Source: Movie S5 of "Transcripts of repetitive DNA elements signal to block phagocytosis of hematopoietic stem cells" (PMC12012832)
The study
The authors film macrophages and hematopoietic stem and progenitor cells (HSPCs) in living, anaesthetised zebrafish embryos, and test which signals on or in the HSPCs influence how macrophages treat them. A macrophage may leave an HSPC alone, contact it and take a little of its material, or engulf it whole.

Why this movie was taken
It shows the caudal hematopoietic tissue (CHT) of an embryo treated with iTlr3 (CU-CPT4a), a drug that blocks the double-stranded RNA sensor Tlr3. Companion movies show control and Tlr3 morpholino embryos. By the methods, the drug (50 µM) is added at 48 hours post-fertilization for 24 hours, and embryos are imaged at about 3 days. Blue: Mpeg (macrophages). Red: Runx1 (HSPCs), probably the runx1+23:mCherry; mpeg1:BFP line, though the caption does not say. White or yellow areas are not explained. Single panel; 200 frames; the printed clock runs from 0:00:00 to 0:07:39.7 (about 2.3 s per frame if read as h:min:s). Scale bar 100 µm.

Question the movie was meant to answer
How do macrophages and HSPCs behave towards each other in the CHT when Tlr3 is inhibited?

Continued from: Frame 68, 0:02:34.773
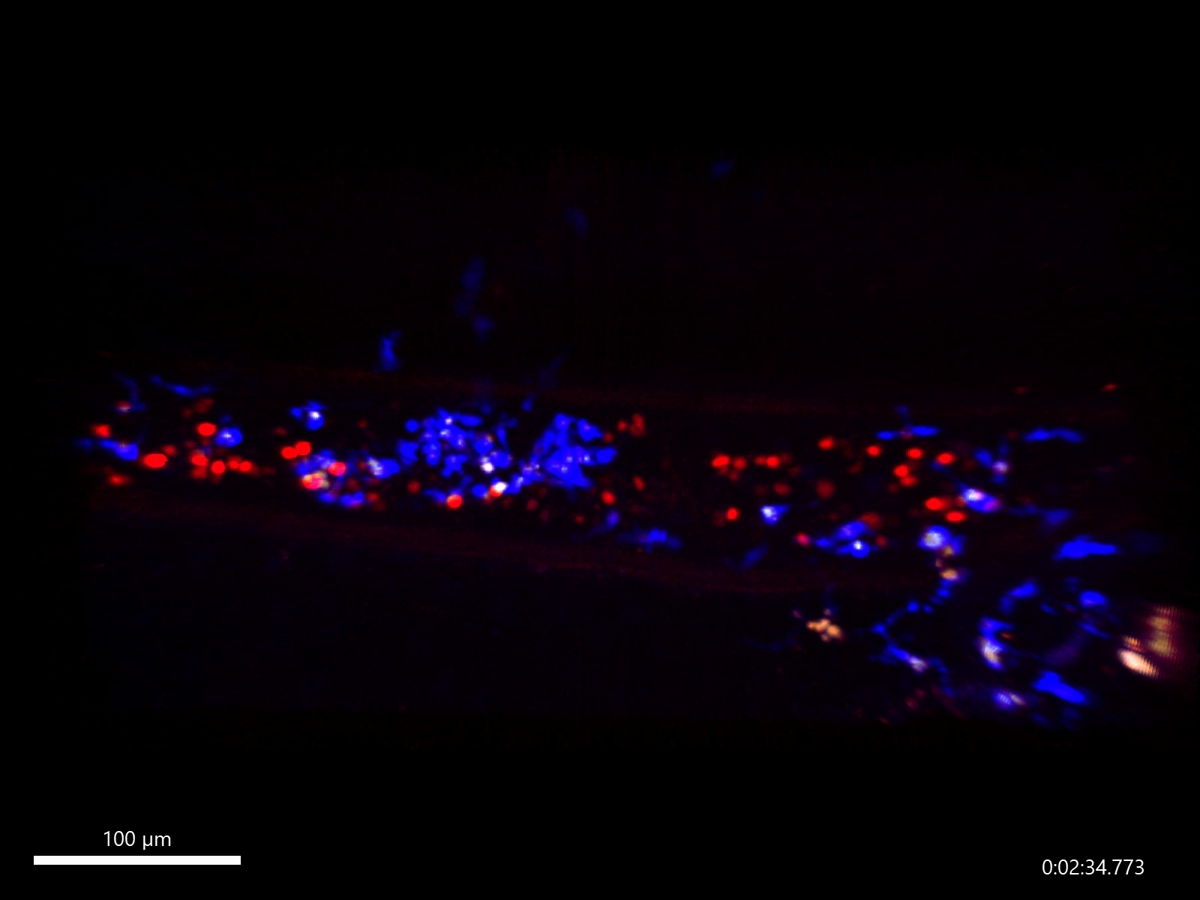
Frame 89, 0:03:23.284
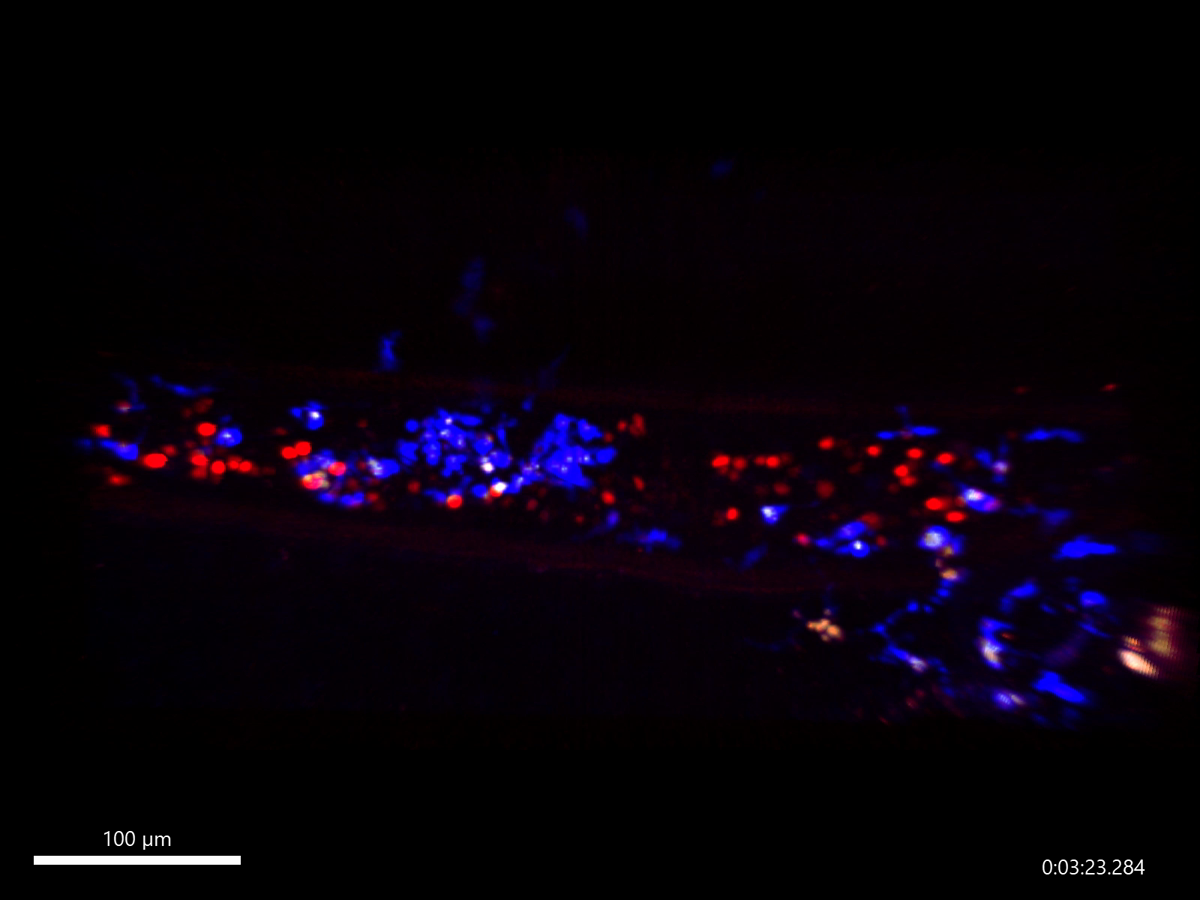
Neither macrophages nor HSPCs change over this interval: the mid-niche macrophages, the oval macrophage with mixed signal and the beaded arm outside the niche all keep their outlines, and no Runx1 cell is taken up, divides or moves off. This fourth hold of about 49 s is one repeated image, and it cannot show whether the new Runx1 contacts, at the stretched macrophage's tip and below the mid-niche crowd, last, or whether the small mixed body is being digested.

Because cells are unseen between time points, the Runx1 cell now set apart from the oval macrophage may not be the one it touched before, so release without engulfment under Tlr3 inhibition is a plausible reading rather than an established event.

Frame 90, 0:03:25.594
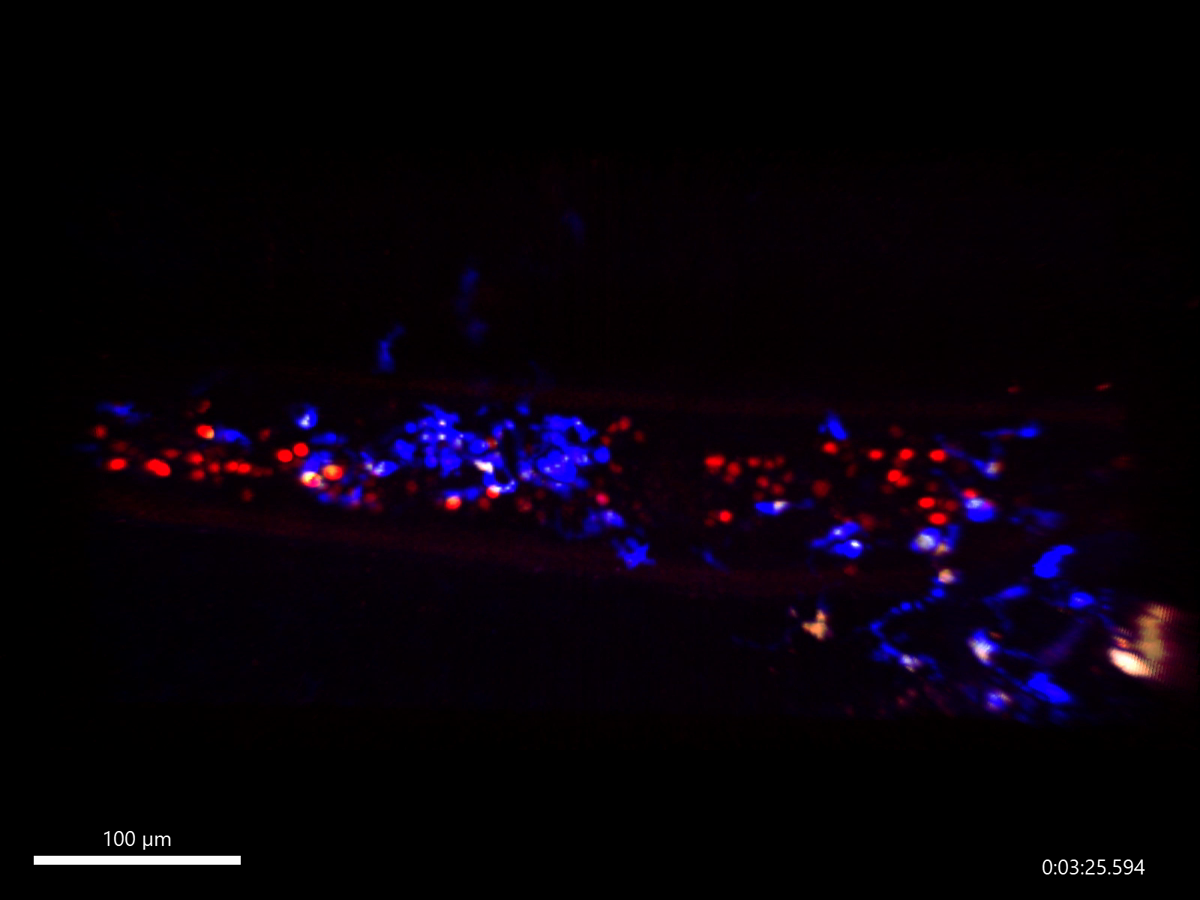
Macrophages keep patrolling while HSPCs mostly stay lodged, and they differ in how firmly they hold Runx1 material. Around the HSPC cluster, the stretched macrophage has drawn in and the Runx1 body at its tip is gone. The two pale spots in this macrophage group are both brighter, but both were already present, more faintly, in earlier images, so they are no sign that the body was eaten; it may have left, changed depth or been taken up unseen. The oval macrophage keeps its mixed signal and has a bright Runx1 body against its edge while the neighbouring pair remains intact, from contact with the same or another HSPC.

The small mixed body now sits where long Mpeg arms converge, so it could be cargo in a living macrophage or an HSPC being touched. The Runx1 body below the mid-niche crowd is still partly overlapped by a pale-loaded macrophage. The rounder macrophage also retains its pale patch.

Outside the niche, one macrophage has pivoted upright and the beaded arm persists. Beyond it, a large patch bright in all signals keeps growing into view, probably autofluorescent tissue brought in as the tail shifts or tilts. Without controls, none of this is specific to Tlr3 inhibition.

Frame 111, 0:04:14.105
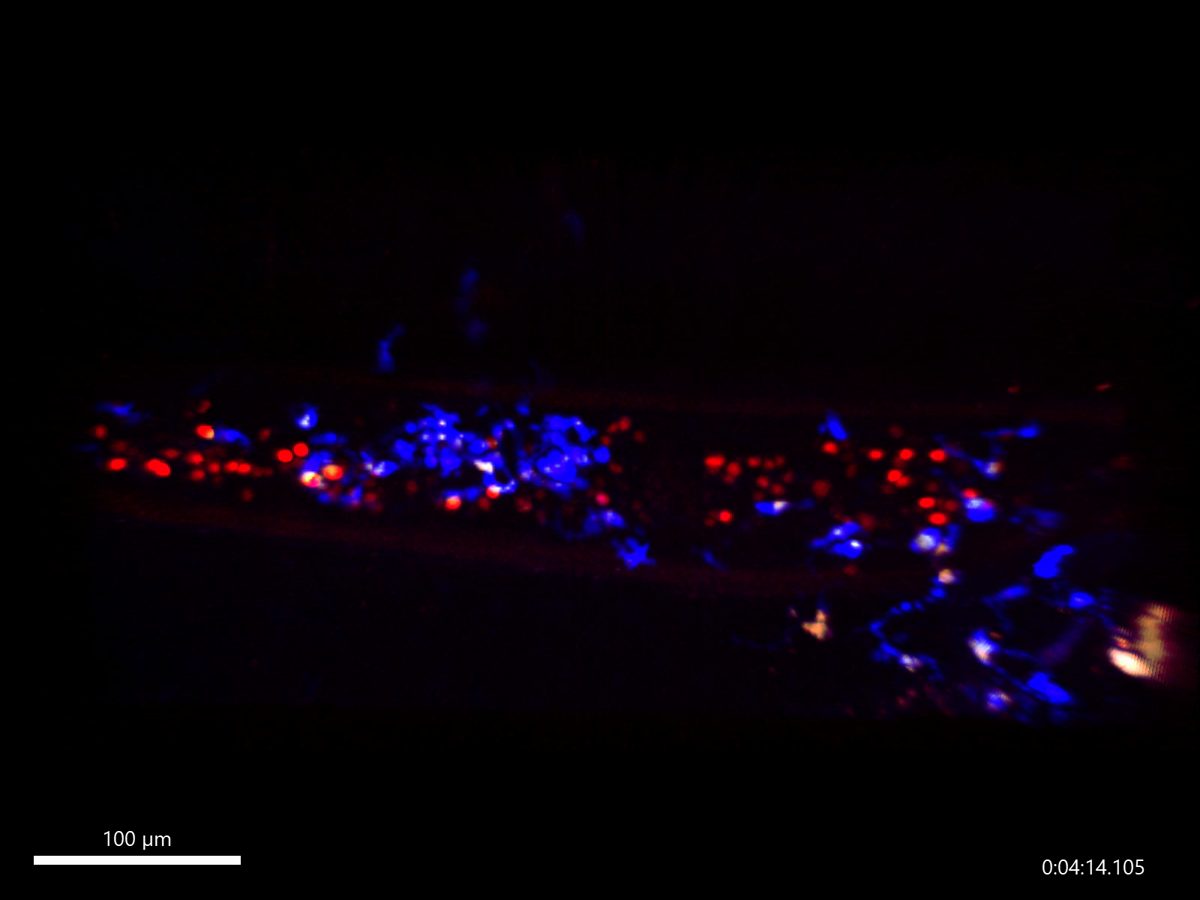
Macrophages and HSPCs do not visibly change over this interval. The oval macrophage still has a Runx1 body at its edge, the small mixed body still sits where the Mpeg arms converge, and the drawn-in macrophage group keeps its two pale spots. No HSPC divides, leaves or is taken up. This fifth hold of about 49 s is one repeated image, so the persistence of these pairings does not show firm adhesion, retained cargo or slow digestion, and it cannot tell where the Runx1 body from the stretched macrophage's tip went.

The Runx1 body at the oval macrophage's edge may be a different HSPC from the earlier one, so successive contacts with different cells fit as well as repeated contact with one. The effect of Tlr3 inhibition stays open.

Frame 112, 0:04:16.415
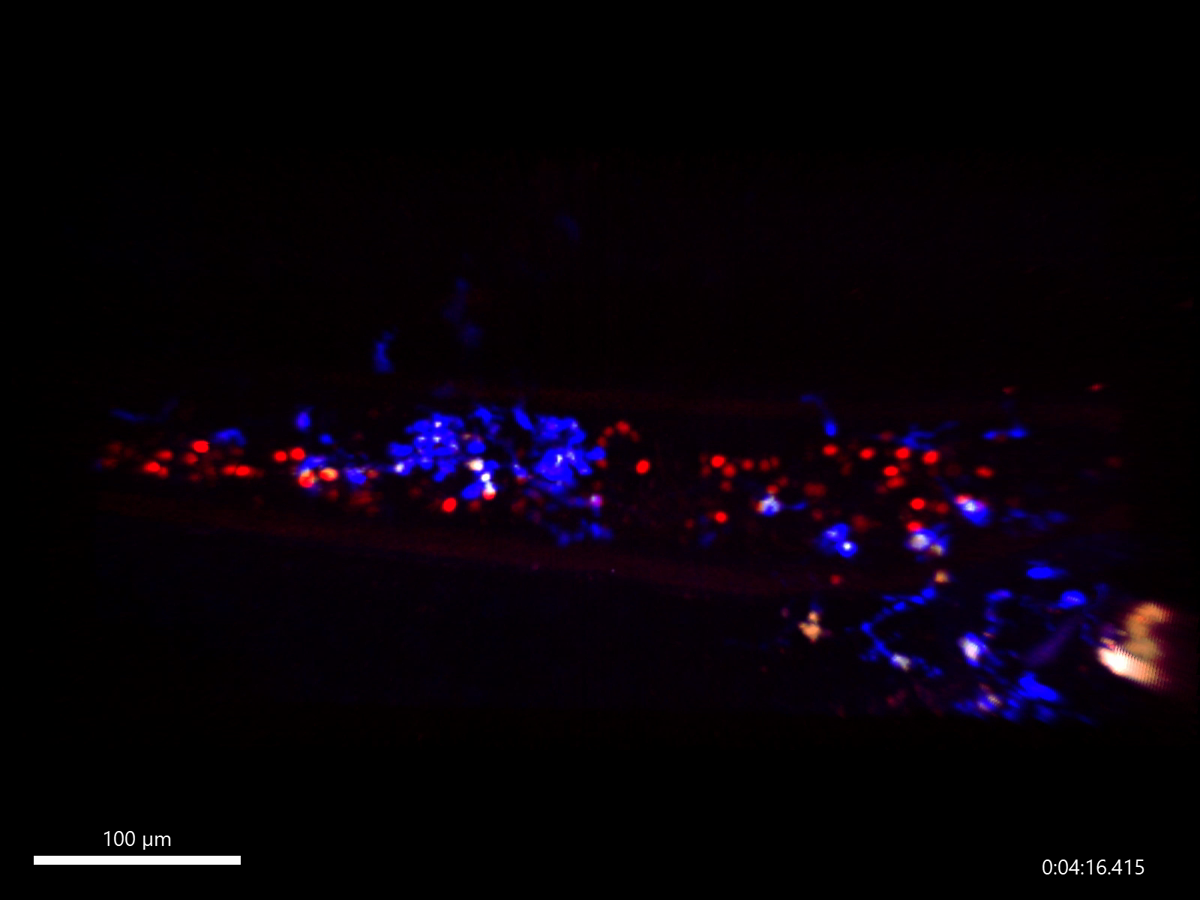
Macrophages keep moving between HSPCs, and one of the uptake candidates now looks more like a contact. Where the Mpeg arms converged on the small mixed body, a plain Runx1 cell now sits with no Mpeg around it, and branched Mpeg processes lie along the nearby row of HSPCs instead. Either the macrophage let go and moved on, or the two had only overlapped in depth.

The oval macrophage has stretched out a tail but still has a Runx1 body at its edge. The rounder macrophage keeps its pale patch and now abuts a Runx1 cell, probably the lower of the neighbouring pair, displaced by about 10 µm. The drawn-in macrophages keep both pale spots, one ringed by Mpeg, which favours internal material of unknown origin. At the lower edge of the mid-niche crowd, the Runx1 body overlapped by pale-loaded Mpeg signal is still there, in its third successive image, which points to a longer engagement.

A bright Runx1 cell has appeared on the other side of the mid-niche macrophages, perhaps newly lodged from the blood or moved in from nearby. Under Tlr3 inhibition, contact and apparent internal material coexist, with no engulfment caught in progress.

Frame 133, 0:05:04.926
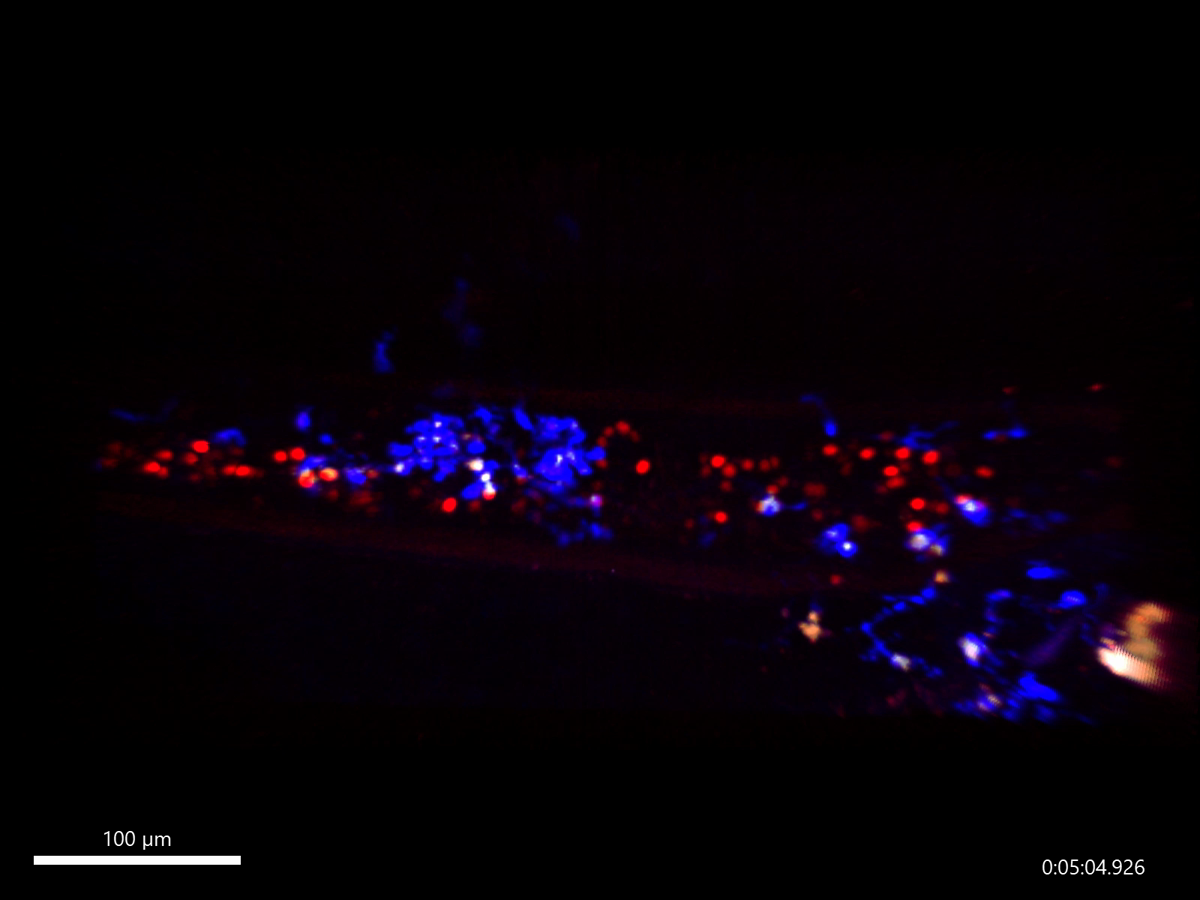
Neither macrophages nor HSPCs change over this interval. The oval macrophage keeps its tail and the Runx1 body at its edge, the rounder macrophage still abuts an HSPC, and the bright Runx1 cell beside the mid-niche macrophages stays put. This sixth hold of about 49 s is one repeated image, so it cannot show whether that Runx1 cell has truly lodged or whether any contact is lasting.

The clock gives about 51 s between distinct images here but only 2.3 s for the first step, which changed the scene as much as any other, so it does not measure real elapsed time. Displacements of about 10 µm per step would be fast for crawling cells in 51 s, so the real spacing may be longer. In other zebrafish work, macrophages stay on HSPCs for up to 45 minutes [PMC9524573]; whether this film spans even one such contact is unknown.

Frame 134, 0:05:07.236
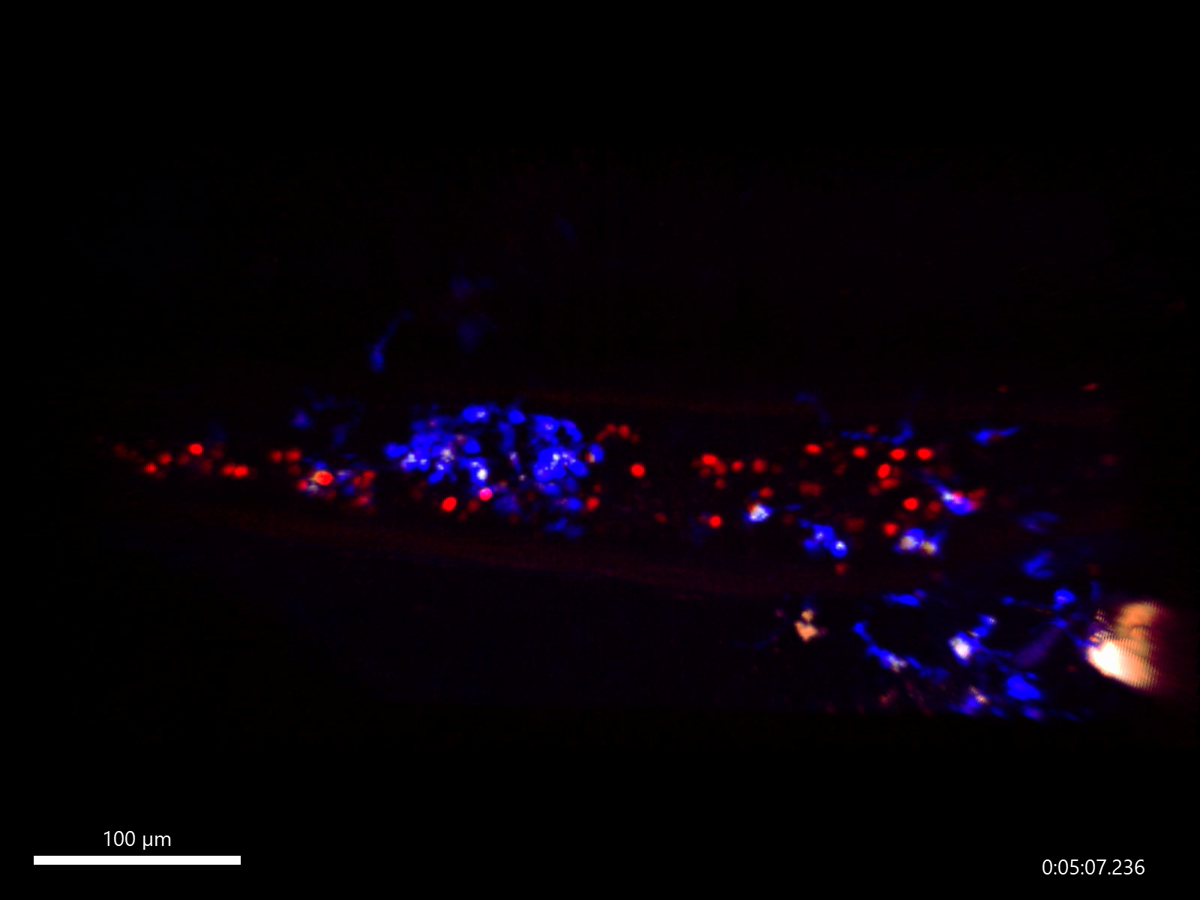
Macrophages continue to make, shift and break contacts among HSPCs that mostly stay lodged. The tailed macrophage, oval earlier, has its Runx1 body now overlapped by Mpeg signal rather than at its edge. At the lower edge of the mid-niche crowd, the Runx1 body previously capped by pale Mpeg signal has become an even blend of Runx1 and Mpeg. Both are candidates for wrapping or uptake, although overlap in depth would look the same. A dim Runx1 body also lies at the tailed macrophage's far flank, perhaps the HSPC that stood alone above it and is now missing there.

By contrast, the HSPC abutting the rounder macrophage now sits about 8 µm farther along, apparently intact, while that macrophage keeps both pale patches. The drawn-in macrophages also retain their two pale spots. The bright Runx1 cell beside mid-niche has stayed, supporting lodging. At the far end of the niche, Runx1 and Mpeg signals have dimmed together, so cells there are probably leaving the imaged depth rather than being cleared.

Outside the niche, the beaded arm has parted into two pieces, which favours two macrophages that had been touching. Whether Tlr3 inhibition alters these outcomes remains open.

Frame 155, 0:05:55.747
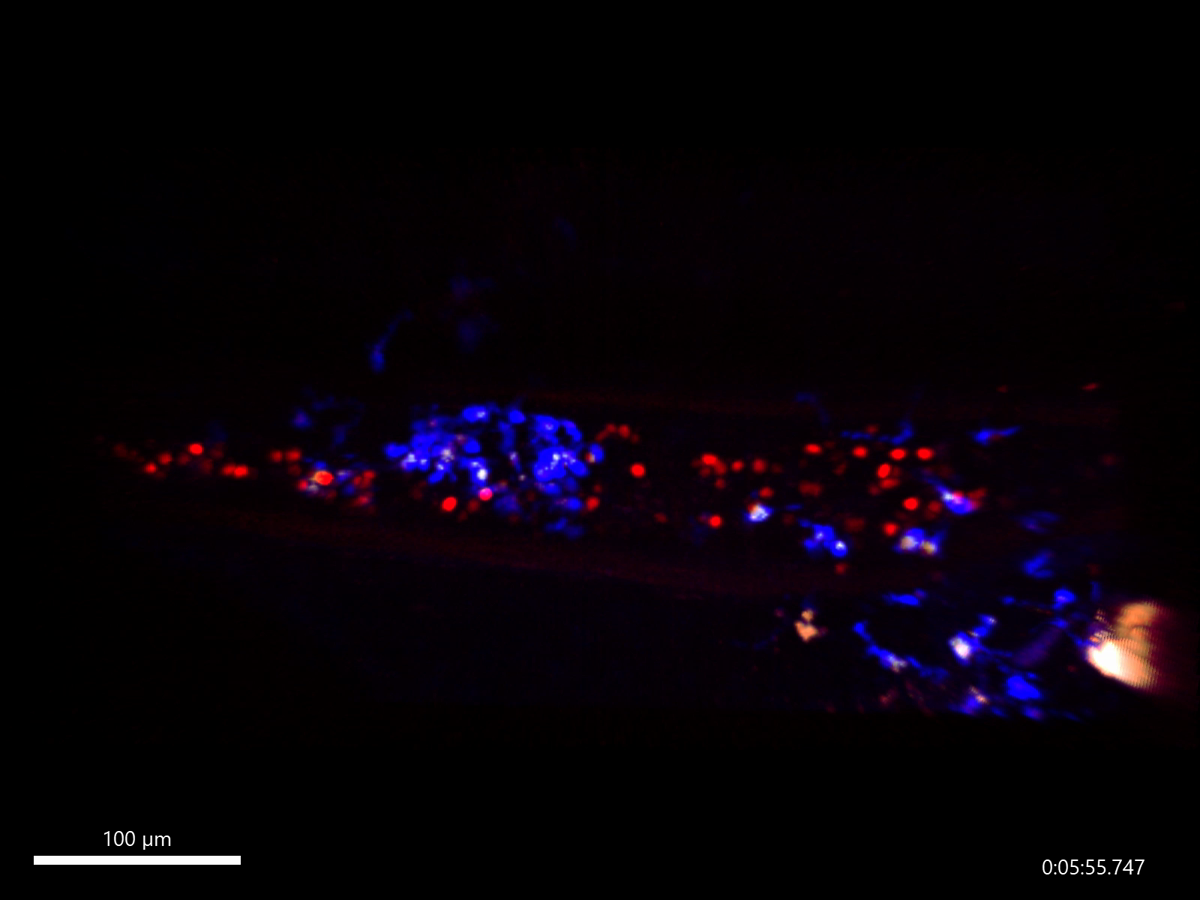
Neither macrophages nor HSPCs change over this interval. The tailed macrophage still overlaps its Runx1 body, the HSPC displaced from the rounder macrophage stays apart, and the two pieces of the beaded arm remain separate. This seventh hold of about 49 s is one repeated image, so it shows neither lasting engulfment nor completed release.

The image does help separate two kinds of mixed signal. Mpeg and Runx1 overlap alone gives a blend, as over the mid-niche Runx1 body, whereas the pale patches in the rounder and drawn-in macrophages also carry a strong third signal, shared with the pigment-like patches outside the niche. That signal may be broad autofluorescence, perhaps from lysosomes or swallowed debris, or an unnamed label. It also appears in the Tlr3 morpholino companion movie, so it does not depend on this drug. The patches may show that macrophages carry material, but not that it came from HSPCs. The tailed macrophage and the mid-niche body are thus the clearer uptake candidates, still unproven.

